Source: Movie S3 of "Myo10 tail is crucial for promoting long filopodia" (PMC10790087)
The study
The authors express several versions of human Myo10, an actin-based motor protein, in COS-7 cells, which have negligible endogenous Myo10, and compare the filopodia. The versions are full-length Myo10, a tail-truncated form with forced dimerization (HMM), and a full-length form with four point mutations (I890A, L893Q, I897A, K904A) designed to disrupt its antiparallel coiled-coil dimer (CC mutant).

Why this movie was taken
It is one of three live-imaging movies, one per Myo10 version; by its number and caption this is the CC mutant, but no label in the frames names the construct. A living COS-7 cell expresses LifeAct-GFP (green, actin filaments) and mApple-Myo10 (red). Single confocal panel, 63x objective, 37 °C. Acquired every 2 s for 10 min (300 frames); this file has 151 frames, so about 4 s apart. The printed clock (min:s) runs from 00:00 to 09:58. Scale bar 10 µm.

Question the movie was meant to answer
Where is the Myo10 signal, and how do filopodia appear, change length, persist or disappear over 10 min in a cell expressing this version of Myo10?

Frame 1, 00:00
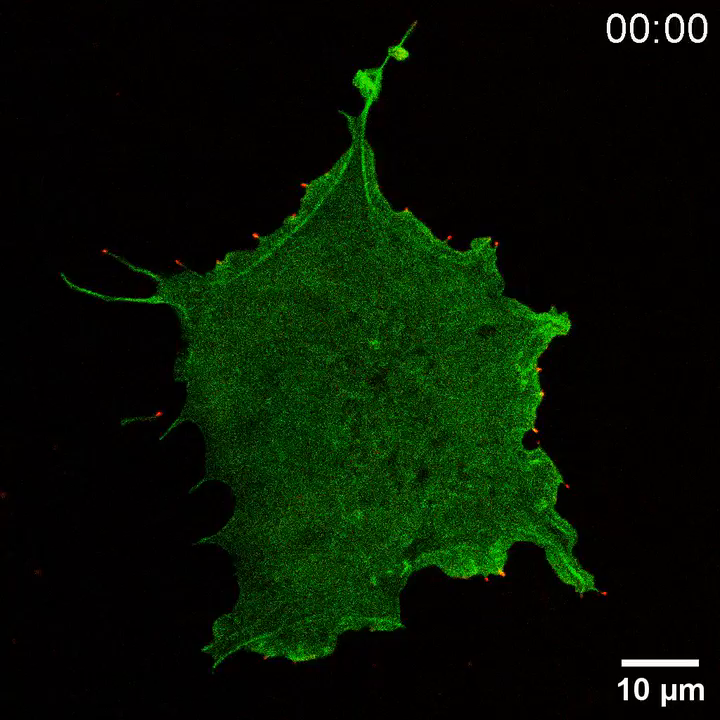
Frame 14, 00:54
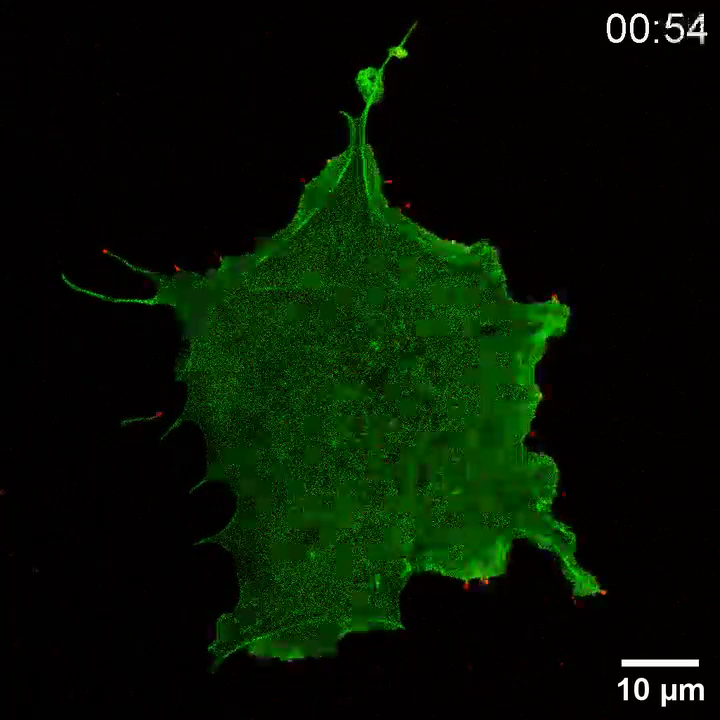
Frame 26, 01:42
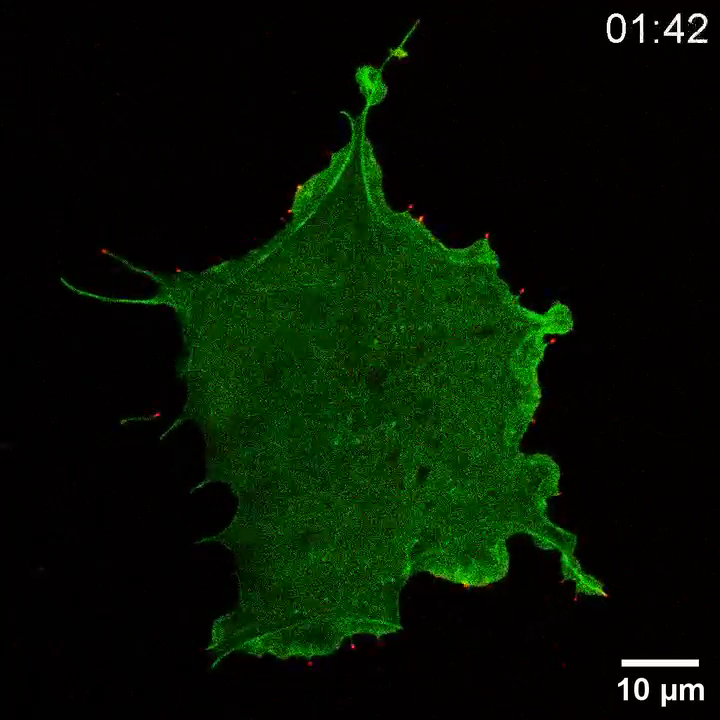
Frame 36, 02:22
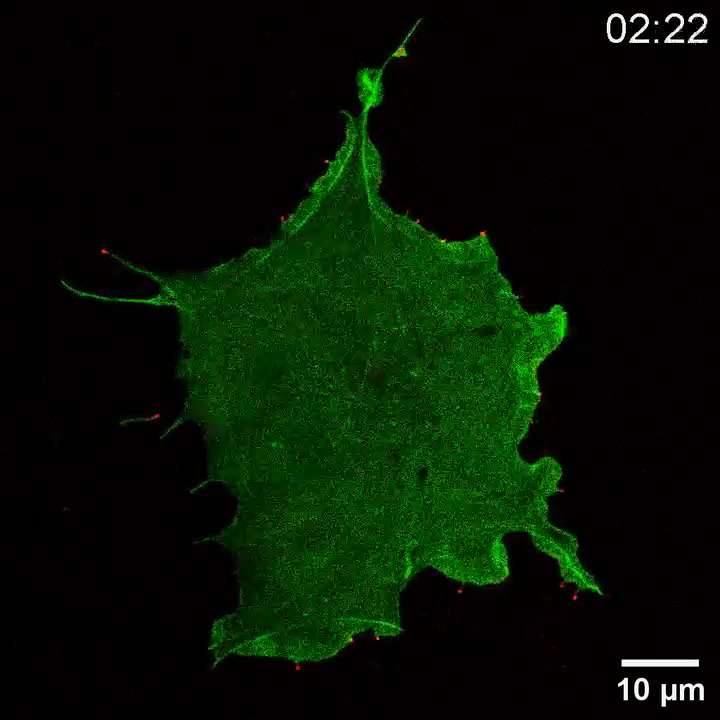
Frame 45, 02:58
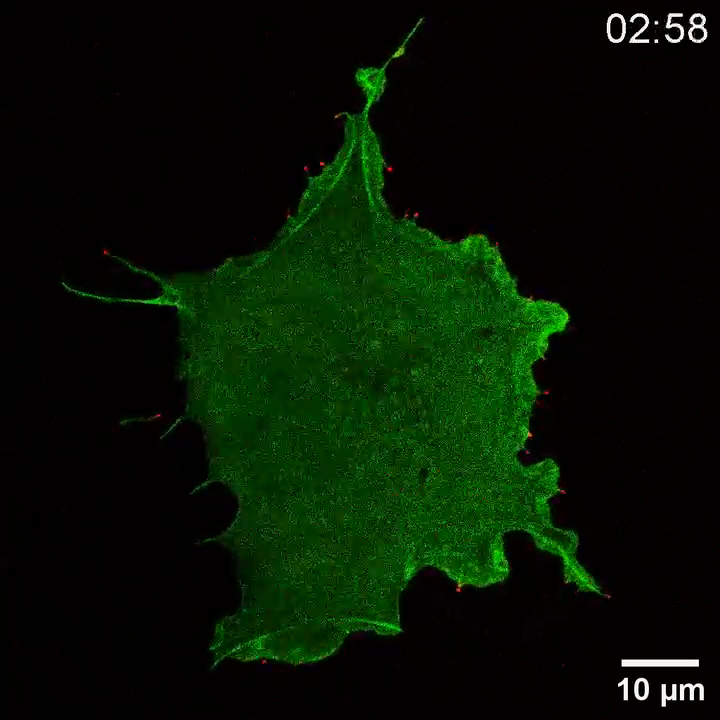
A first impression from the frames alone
A beaded retraction-like process loses its swellings, the neck fills with cytoplasm, and the tip then gains Myo10. Frames: two swellings, the outer one rich in Myo10, sit on the process at the start. The outer one fades by about 03:30, and the inner one is absorbed as actin-rich cytoplasm fills the neck. The far tip acquires clear Myo10 by about 05:22, keeps it, and ends about 2 µm farther out. Inference: the cell may be re-using a retraction fibre as a track, turning it into a filopodium, and Myo10 stored in the outer swelling may be released and walk to the tip. Straightening or tilting could mimic the extension.

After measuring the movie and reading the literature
Beaded cell process loses bulge, later gains motor
In one cell, a thin beaded process empties its motor-rich bulge, keeps creeping slowly outwards and only later collects the motor protein Myo10 at its tip, and the film does not show where that motor came from.

What cannot be tested comes first. The film holds one such process in one cell, its formation was not filmed, and no marked Myo10 or actin exists, so neither its identity as a retraction fibre nor the source of its tip Myo10 can be proved. The other two movies, with different constructs, do not show the sequence (0 of 2).

The reader's sequence is real. Two swellings sit on a thin process above the neck; only the outer is rich in Myo10 (red/green 0.44 against 0.13). It drains, half by about 02:54 and three quarters by about 04:31, the inner one joins the neck by about frames 51-61, and the tip ends about 2.1 µm farther out with 3.5 times its starting Myo10. The tip already held a trace of Myo10 at the start, and its lasting rise begins near 04:47, with compression blurring that time.

Straightening explains little: the process is straight by frame 51 and most advance follows. Tip and bead remnant move apart, as growth at the tip with rearward flow would give, though stretching remains possible because shaft actin signal halves. The advance at frames 36-73 precedes the lasting Myo10 gain for four of four thresholds, so that gain does not start it. At about 4 nm/s it is over twenty times slower than the paper's CC-mutant elongation (103.8 nm/s).

Did bead Myo10 walk to the tip? Mostly unsupported. About 10,000 red units leave the bead by frame 65 with no rise in shaft plus tip, although published runs would take seconds, and the larger tip gain comes after the bead has nearly gone. But one measurement favours it: between frames 65 and 89 the last remnant loses about 2,260 units while shaft plus tip gains about 1,320. A small direct contribution therefore stays open, and a sparse stream would be invisible.

My first draft suggested that refilling the base triggers tip loading. The test went against it: the tip brightens 6-7 frames before the lamella front advances, at all four thresholds. Supply from the cell side is a guess. Red signal elsewhere in the cell falls and then recovers, so some late tip gain may be shared.

The source paper's text and four figures do not describe this; supplementary panels could not be opened. Tip accumulation during extension is known, as is tip loading without the coiled coil. This is one modest new case.

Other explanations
1. Bead Myo10 is released and walks to the tip (about 20%). For: bead lost more than the tip gained, and the frames 65-89 budget fits. Against: about 10,000 units vanished over frames 5-65 with no shaft-plus-tip rise; smooth published runs of 0.9-1.4 µm/s need only seconds; remnant moves rearwards; the larger rise comes after the bead. Lag correlation of bead loss with tip gain peaks at only 0.07.
2. Bead Myo10 returns to the cell pool and later reaches the tip (about 15%): not separable here.
3. Refilling of the base gates tip loading: not supported. Tip onset precedes the front by 6-7 frames in 4 of 4 thresholds; the neck had joined the inner swelling earlier (frames 51-61), so a looser link survives only as a coincidence in one event.
4. Straightening or tilt alone (under 10%): path/chord limits the first; the second would need about 6 µm of height, out of confocal focus (inference), though the tip is visible at frame 1.
5. Focus or codec artefact for the tip gain (about 10%; higher for exact timing). For: left dot A's redness swings 110, 25, 181, and red pixels elsewhere in the cell fall from 419 to 108 by frame 95 and recover to 230, so some late gain may be shared. Against: dot A's summed red ends +31%, dot B's -8%, against 3.5-fold here, and the tip's first rise occurs while red elsewhere falls.
6. Stretching or pulling by the moving neck: cannot tell.

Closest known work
Nearest: PMC11527427 (opened, passages). Same: Myo10 accumulates in filopodial puncta during extension. Differs: HaloTag-Myo10 in U2OS cells, no beaded process in the passages read. Left as new: one CC-mutant example on an old beaded process that crept before its lasting tip gain.
PMC5077179 (opened, passages): Myo10 reaches tips by diffusion and active runs; removing the coiled coil (Δ2) leaves trafficking near normal. Same: loading without the coiled coil. Differs: single molecules, no bulge.
PMC5651867 (opened, passages): COS-7 filopodia re-extend in cycles; differs in fast phases from tips already holding Myo10.
PMC4167701 (opened, but keywords gave no match): by its abstract, local lamellipodial cycles mature filopodial adhesions.
PMC9950420 (not opened, abstract): swellings on retraction fibres as migrasome precursors.
PMC10790087 (source, opened): does not describe it.

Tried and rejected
Outward Myo10 front in the kymograph: none seen, but a sparse flux would be missed and no visible positive control was run. Lag correlation: no positive peak above 0.07. Base-filling trigger, kept in my first draft: dropped, since the tip leads the front. Stage-drift registration locked onto crop edges or moving structures in several regions; discarded except one region. Bead red as bleed-through: rejected, R/G about three times the inner bead's. Tip Myo10 as wholly new: rejected, weak red in frame 1. Extension before frame 36 as proof of early creep: weakened, threshold-dependent.

